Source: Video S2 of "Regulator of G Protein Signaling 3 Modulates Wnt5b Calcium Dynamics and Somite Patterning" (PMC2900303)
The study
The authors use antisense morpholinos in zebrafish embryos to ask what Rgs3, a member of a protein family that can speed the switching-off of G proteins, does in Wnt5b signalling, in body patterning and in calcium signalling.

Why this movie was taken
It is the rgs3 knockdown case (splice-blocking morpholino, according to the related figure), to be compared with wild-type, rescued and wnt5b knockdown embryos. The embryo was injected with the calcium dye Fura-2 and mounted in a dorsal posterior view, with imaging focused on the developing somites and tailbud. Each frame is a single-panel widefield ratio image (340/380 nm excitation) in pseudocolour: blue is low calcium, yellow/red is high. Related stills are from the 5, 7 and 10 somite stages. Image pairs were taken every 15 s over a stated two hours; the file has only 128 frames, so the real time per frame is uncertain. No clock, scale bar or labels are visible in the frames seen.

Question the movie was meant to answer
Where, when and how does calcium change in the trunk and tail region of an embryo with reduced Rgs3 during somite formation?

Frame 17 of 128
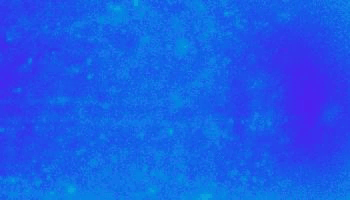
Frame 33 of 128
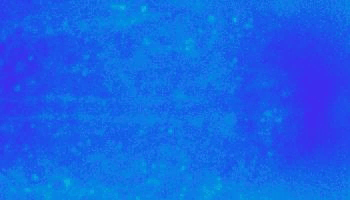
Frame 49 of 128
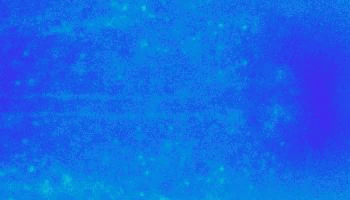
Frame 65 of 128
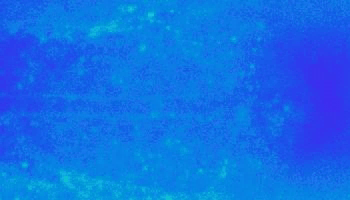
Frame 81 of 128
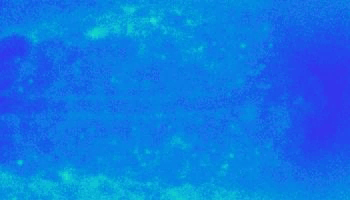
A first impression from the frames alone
The same small patch fires twice, the second time stronger and wider. The patch is visible at frame 49 and absent at frames 48 and 51. The notes record a larger repeat at frame 53 that is quiet by 54. A stationary site with full recovery between events is the best candidate here for store release and refilling in a few cells. The growth from first to second event suggests recruitment of neighbours, though two events cannot establish that.

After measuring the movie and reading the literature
Same tailbud patch flashes repeatedly, without steady growth
In one zebrafish embryo with reduced Rgs3, a small patch near the tail brightened in two single movie frames four frames apart, the second time brighter and wider, but an earlier and larger flash at the same place rules out steady growth, and the cause of the repeats cannot be tested in this file.

What cannot be tested comes first. The file has no separate 340 and 380 nm channels, no cell outlines, no drug block and probably only about a quarter of the recorded time points, and there is one rgs3 morphant movie. Cause and mechanism are therefore open.

What is seen: one pair of flashes, in one embryo, in one of four movies. A patch beside the tailbud, across the midline from a lasting bright cluster, rises at frame 49 and again at frame 53 and is at baseline before, between and after. The second is brighter (0.053 against 0.039). It is also truly wider, 21.0 against 14.9 pixels; scaling up the first flash gives 15.0, and never more than 16.2 in 35 trials. The first footprint lies inside the second. I first reported no tissue movement; a checked measurement shows about 1 to 2.6 pixels of drift towards the tail, which accounts for part of the shift in centre. The first reader's description holds.

The growth reading does not go further. A larger event at frame 6 had already covered the site, so compact areas run 1141, 328, 705 pixels: no progressive recruitment. Transients last at most 30 s by the authors' definition, while saved frames are probably about 56 s apart, so each flash was caught at an unknown phase. A wider second flash may be one caught nearer its peak. Store refilling cannot be read.

Is the site special? Evidence is mixed. It is the only region covered by four or more event frames (6, 49, 53, 79). Random placement gives four or more somewhere in 19% of trials, five or more in 1.3%, but the higher counts rest on few pixels at the edges of huge events, and the test assumes that events can fall anywhere. Limiting events to the posterior makes a close pair less surprising (about 5%).

Motion is unlikely: the negative side is no deeper than in quiet frames. The other three movies show no same-site pair and 0-1 events each, with at least 75 of 80 planted flashes recovered; one corner of the rescue movie was unusable.

The source paper already reports frequent brief transients in rgs3 morphants and responses in neighbouring cells. Figures 2, 4, 5 and S2 do not show this patch, and no passage read treats repeats at one site. What remains new is a repeat at one place in one embryo. The full 15 s series with both channels, in several embryos, would settle it.

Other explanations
1. Recruitment of more neighbours at the second flash (first reader), about 15% as cause of the size change. For: widening is real; the paper says initiating transients lead to responses in neighbours. Against: n = 2; the earlier frame 6 event at the site was larger (1141, then 328, then 705 px), so no progressive growth; sampling phase explains it as well; a single broad surface cell with widefield blur is not excluded.

2. A repeat-active site versus chance overlap. For a repeat-active site: the only place covered by 4 or more event frames is one 445 px region centred at (287,74), on this patch (frames 6, 49, 53, 79); 34 px reach 5 and 1 px reaches 6. Randomly shifted footprints reach 4 or more somewhere in 19% of trials, 5 or more in 1.3%, 6 in 0.03%. Two centres within 5 px and 4 frames: P 0.0055; ignoring time 0.08. Against: all these nulls assume uniform placement; with five events limited to the posterior, ignoring time, P is 0.05; the 5 and 6 counts rest on edges of very large events. Undecided.

3. Debris or motion between exposures, about 7%. For: every event lasts one saved frame; tissue does drift slightly. Against: the negative side is no deeper than in quiet frames (-0.011 and -0.009 against -0.007 to -0.015). A single high-ratio particle is not excluded.

4. Compression, flicker or duplicate frames, under 2%: flicker SD 0.0011, no duplicates.

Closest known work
Nearest: PMC2900303 (opened; the source). Same embryo and event class, higher frequency and spread to neighbours stated. Left as new: one site active repeatedly, in one embryo.
PMC10751931 (opened, passages): zebrafish dorsal forerunner cells, brief fluxes in clusters of 2-6 neighbours; differs in stage, tissue and genotype.
PMC5317010 (opened, passages): fly discs, local spikes and repeated waves that often start near the same place in one disc; differs in organism and sampling.
PMC5423769 (opened, passages): zebrafish sec14l3 mutants, counts of transients per location at sphere stage; no event-to-event size.
PMC5251937 (opened, passages): regional calcium levels through segmentation, not brief transients.
The 10 searches matched titles and abstracts only, so older transient papers outside the open set were not read.

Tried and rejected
Noise, flicker, duplicates. Brightness scaling alone as the cause of widening. My own first claim of zero drift: wrong. The idea that the site fires only twice. Progressive growth. Blindness of the scan in the controls. A looser first scan gave many false hits in the rescue movie. Long-interval drift estimates were erratic and not used.

